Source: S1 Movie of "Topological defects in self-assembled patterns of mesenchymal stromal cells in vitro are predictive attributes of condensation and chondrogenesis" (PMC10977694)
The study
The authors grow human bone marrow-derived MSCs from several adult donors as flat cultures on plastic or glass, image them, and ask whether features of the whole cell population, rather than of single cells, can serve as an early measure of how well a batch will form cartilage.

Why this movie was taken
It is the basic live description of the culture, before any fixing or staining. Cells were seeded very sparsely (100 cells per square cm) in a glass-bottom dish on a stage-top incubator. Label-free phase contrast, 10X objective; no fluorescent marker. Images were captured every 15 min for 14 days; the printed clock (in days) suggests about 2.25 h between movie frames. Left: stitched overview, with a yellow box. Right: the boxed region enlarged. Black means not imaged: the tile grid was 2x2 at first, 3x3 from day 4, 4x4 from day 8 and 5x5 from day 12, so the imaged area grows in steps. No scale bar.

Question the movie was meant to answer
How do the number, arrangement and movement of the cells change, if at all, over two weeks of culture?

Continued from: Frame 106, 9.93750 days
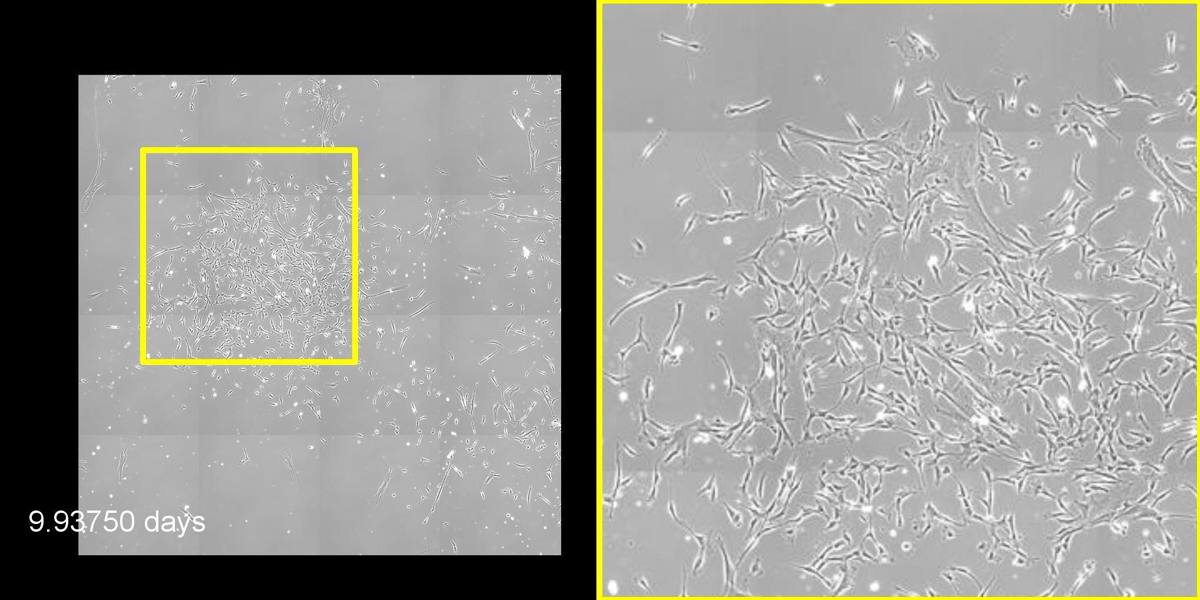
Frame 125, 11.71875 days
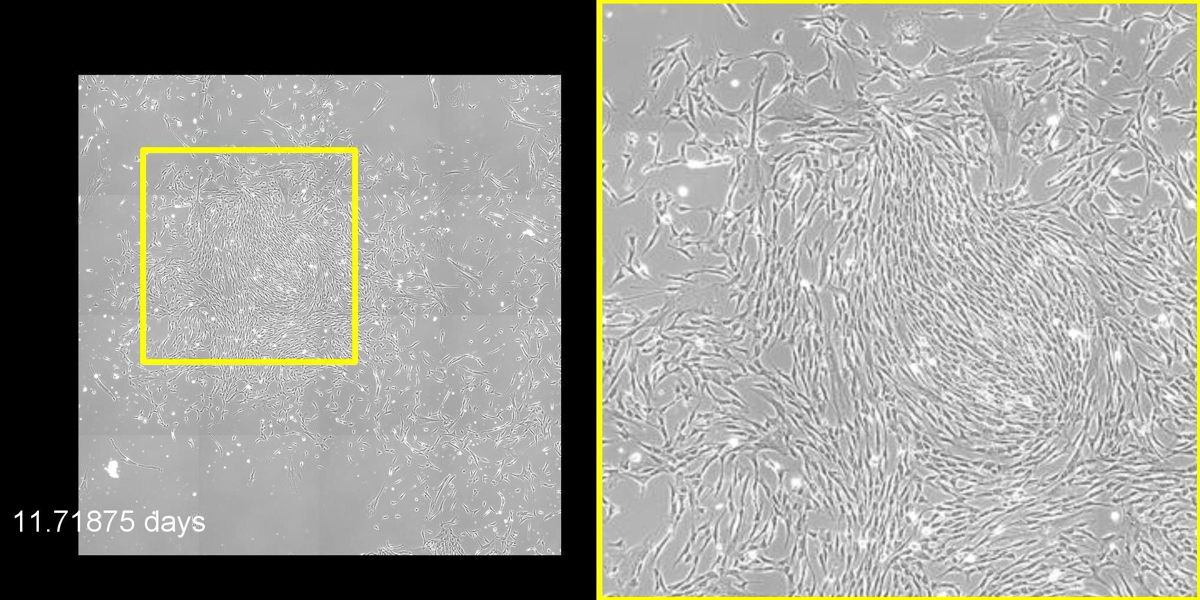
The MSC colony passes from crowding to lasting collective order. Attached cells in the enlarged region rise from around 550 to roughly 1,700, so division probably still dominates. Most interior gaps fill between days 10.2 and 11.2.

Order follows density. Short runs still cross through day 10.5, partial streams form by 10.8 to 11.2, and by 11.44 hundreds of slender cells share a stream that bends from near-vertical to diagonal across the colony. It persists at 11.72, unlike earlier arcs. Alignment over several cell lengths (0 random, 1 parallel) stays near 0.2 to day 10.2, then climbs through 0.35 at 10.8 to 0.52. Packed spindles probably align because neighbours block turning and sideways protrusion, with aligned matrix perhaps helping. Streams of different direction meet toward the lower colony, while the looser margin stays branched and disordered. Individual cells cannot be followed, so stable pattern need not mean stationary cells.

Near the upper edge, a broad, flat cell (or overlapping cells) fans out, its striations probably stress fibres, and small cells pack around it. Beyond it, the outlying cell flattens into a thin star shape from about day 10.8, still apparently single as the margin reaches it.

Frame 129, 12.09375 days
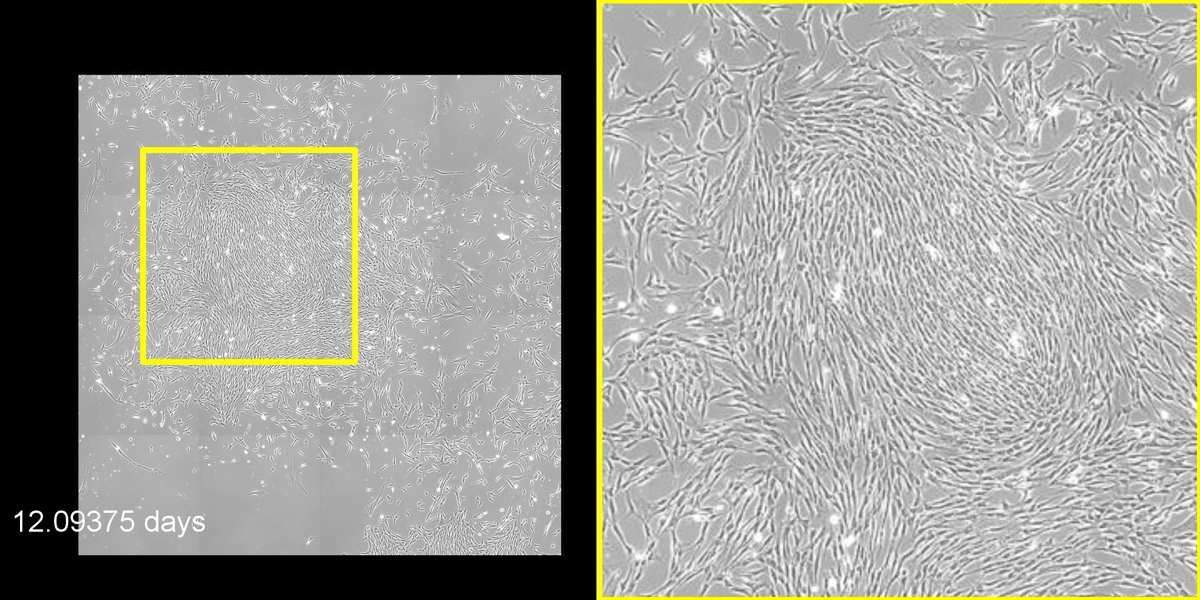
The MSC stream keeps its order while its cells reorient and recruit neighbours, so the collective pattern is stable but not frozen. At its upper end, cells that ran near-vertically at day 11.72 tilt, and by days 12.00 to 12.09 they arch over the colony's shoulder into the long diagonal stream, while the outer flank stays steep. Cells at the loose upper margin probably turn as crowding and contact with aligned neighbours narrow their choices; continued division may add pressure, but individual paths cannot be followed.

The broad, striated cell near the upper edge narrows and is no longer recognisable by day 12.00. It may have retracted, moved or been overlain, and slender cells now curve through that area, so the packing around it was temporary. Streams still meet at angles along the colony's side, with branched cells beyond.

Bright bodies dot even the packed interior and change place between frames; some may be mitotic, so crowding need not have stopped division. The separate lower group also looks denser, so growth is not confined to one colony.

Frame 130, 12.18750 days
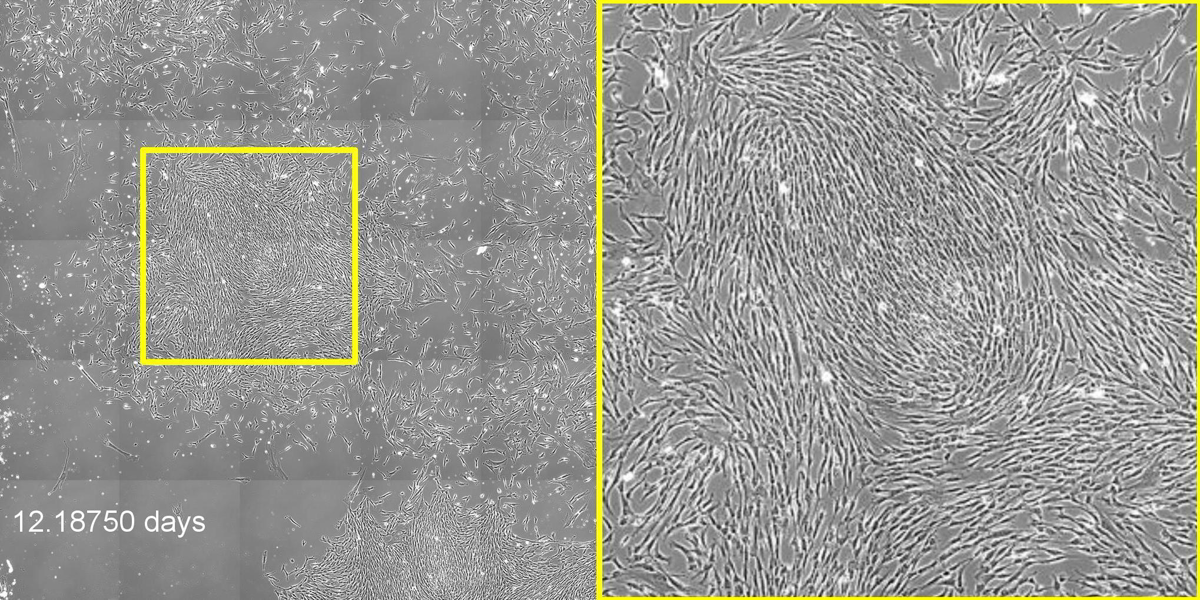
The MSC colony holds its collective pattern over these 2.25 h. Once the view's shift is allowed for, the long diagonal stream still arches over the upper shoulder and curves at its lower end toward a near-horizontal stream, with a seam where directions meet. Contact with already aligned neighbours probably keeps restoring each cell's axis while small moves continue.

Most apparent gains come from wider imaging, now 5x5. The lower group proves to be a large, packed colony with its own near-vertical and oblique streams and a fairly abrupt edge against bare ground, while another dense group lies beyond the upper margin. Order therefore seems to arise separately wherever cells crowd. Between these groups lie sparse small cells and a few very long or broad, branched ones. One such broad cell stays in place across both frames, in keeping with large, quiet cells. Founders probably differed widely in output, although the groups' ancestry cannot be traced here.

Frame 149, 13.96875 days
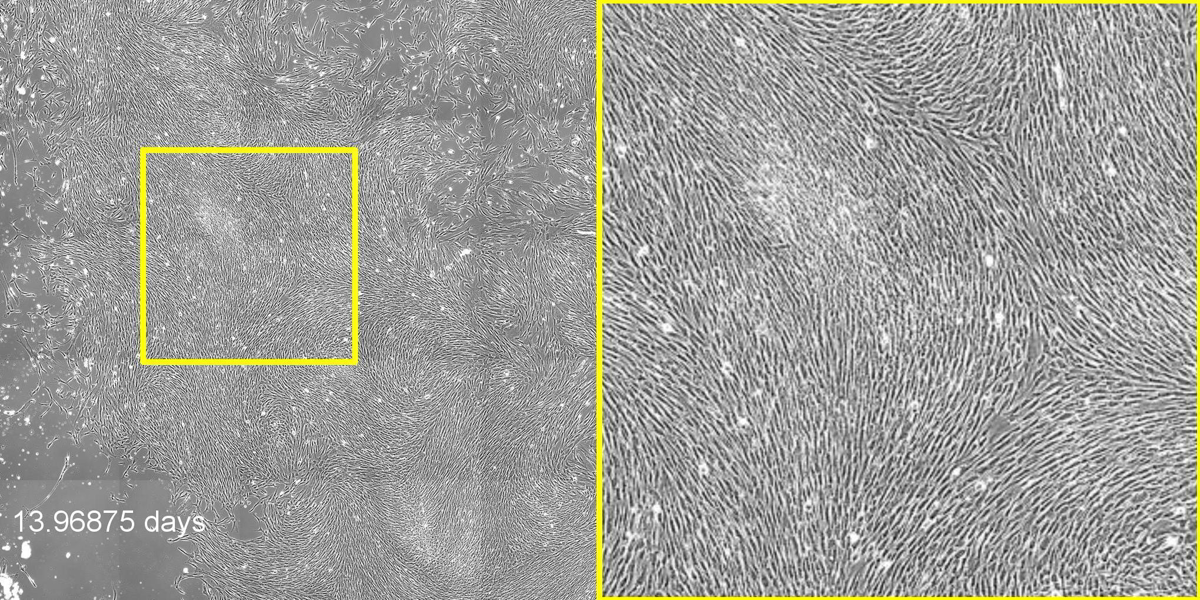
The MSC colonies grow into one another and become a nearly continuous, aligned sheet. Gaps inside the enlarged region mostly close by about day 13.0, then the sparse ground toward the lower colony fills by day 13.7, probably by division plus outward crawling. Some sparse and bare areas remain farther out. Within the enlarged region the number of distinguishable cells, about 2,000 to 2,300, barely rises once the gaps close. Division may be slowing there, but crossing cells and hidden, overlapping ones could mask it.

Alignment still increases, from about 0.63 to 0.77, as neighbouring streams merge into larger domains. Crowding at the colony's core goes beyond alignment. A faint bright patch lies near the stream's curved lower end by about day 12.3; it is joined or replaced by a broader one farther up the stream, strong from day 13.0 to 13.7 and softer by 13.97. The lower colony has one at least as early. Their cells look short and indistinct, so they are probably thicker, tilted or piled up under compression. Multilayering cannot be proved in phase contrast.

Order also keeps remodelling: the stream's curved lower end opens into near-vertical rows by day 13.7. Directions still conflict at three-way junctions, where cells cannot match all neighbours.

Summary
Human marrow MSCs adhere, crawl, divide and, once crowded, orient by one another. In the enlarged region, one doubled spindle (probably two sisters) at day 0.09, joined by a cell that crawled in at about day 0.3, became about eight attached cells by day 2 and just over 30 by day 5.16. Likely daughters crawled apart, so the early colony was loose and its axes unrelated. Growth was uneven: it paused near day 5, then numbers reached nearly 100 by day 7, roughly 140 by day 8, 550 by day 9.9 and 1,700 by day 11.7. It then nearly levelled at about 2,000 to 2,300 distinguishable cells from day 12.2. Local division probably supplied most of this, although immigration and a wider imaged area contributed.

Contact came before order. From day 6.5 cells formed branching chains and short parallel runs that kept dissolving. Alignment over several cell lengths stayed near its floor until about day 10.2, then rose steeply as the gaps filled; by day 11.44 hundreds shared a curved stream, probably because neighbours blocked turning. Other colonies developed streams too, and by day 13.97 they had merged into a nearly continuous sheet with conflicting directions at junctions and bright, probably thickened patches. Some outlying ground stayed sparse or bare.

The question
The movie answers number and arrangement clearly, and movement only partly. Cells rise from a few founders to a nearly confluent sheet (days 0.09, 5.16, 7.97, 11.72, 13.97), though late counts are rough. Arrangement passes from scattered, to a crossing mesh at day 7.97, to streams at day 11.72, to joined, aligned domains at day 13.97; the alignment index (0 random, 1 parallel) goes from about 0.2 at day 10.2 to 0.5 at day 11.7 and nearly 0.8 at the end. Early cells move individually, repolarising between frames. Later the pattern still remodels, as when the stream arches over at day 12.0 and opens into near-vertical rows by day 13.7. Single cells cannot be tracked in the packed sheet at 2.25 h spacing. In the paper's hourly S2 Movie of this culture, consecutive frames match each other better after about day 13.5 than on days 12.5 to 13.2, so motion probably slows in the last half day; collective flow is unproven. Crowding as the cause of alignment is only a correlation.

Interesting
1. Bright patches form in dense colony cores, faint from about day 12.3 in the enlarged region, with another in the lower colony. Cells may be piling up or thickening under compression, perhaps an early condensation-like state. The patches are clear; multilayering is a guess. In myoblast sheets, second layers start at stationary comet-shaped orientation defects (PMC10019763), and the first faint patch here lies at a bend in the stream. Confocal stacks with nuclear and actin stains, plus N-cadherin, would test it.

2. Streams meet at three-way junctions at day 13.97, and a small gap remains near one. This resembles defects in a nematic (an ordered layer of rods), where cells cannot match every neighbour. I am confident of the geometry, but not of any effect on the cells. Orientation maps, cell tracking and traction measurements could show whether defects steer flow or density.

3. Founders differ: an outlying cell stayed nearly still from day 4.5 to about 12 without visibly dividing, alternately compact and flattened, while colony cells multiplied. That far exceeds the 84 h used elsewhere to call a marrow stromal cell non-dividing (PMC13473582). Large cells were often slow too, although one probably retracted at day 8.16. The outlying cell may be senescent or quiescent; which of these is unknown. Lineage barcoding, EdU and senescence-associated β-galactosidase would test it.

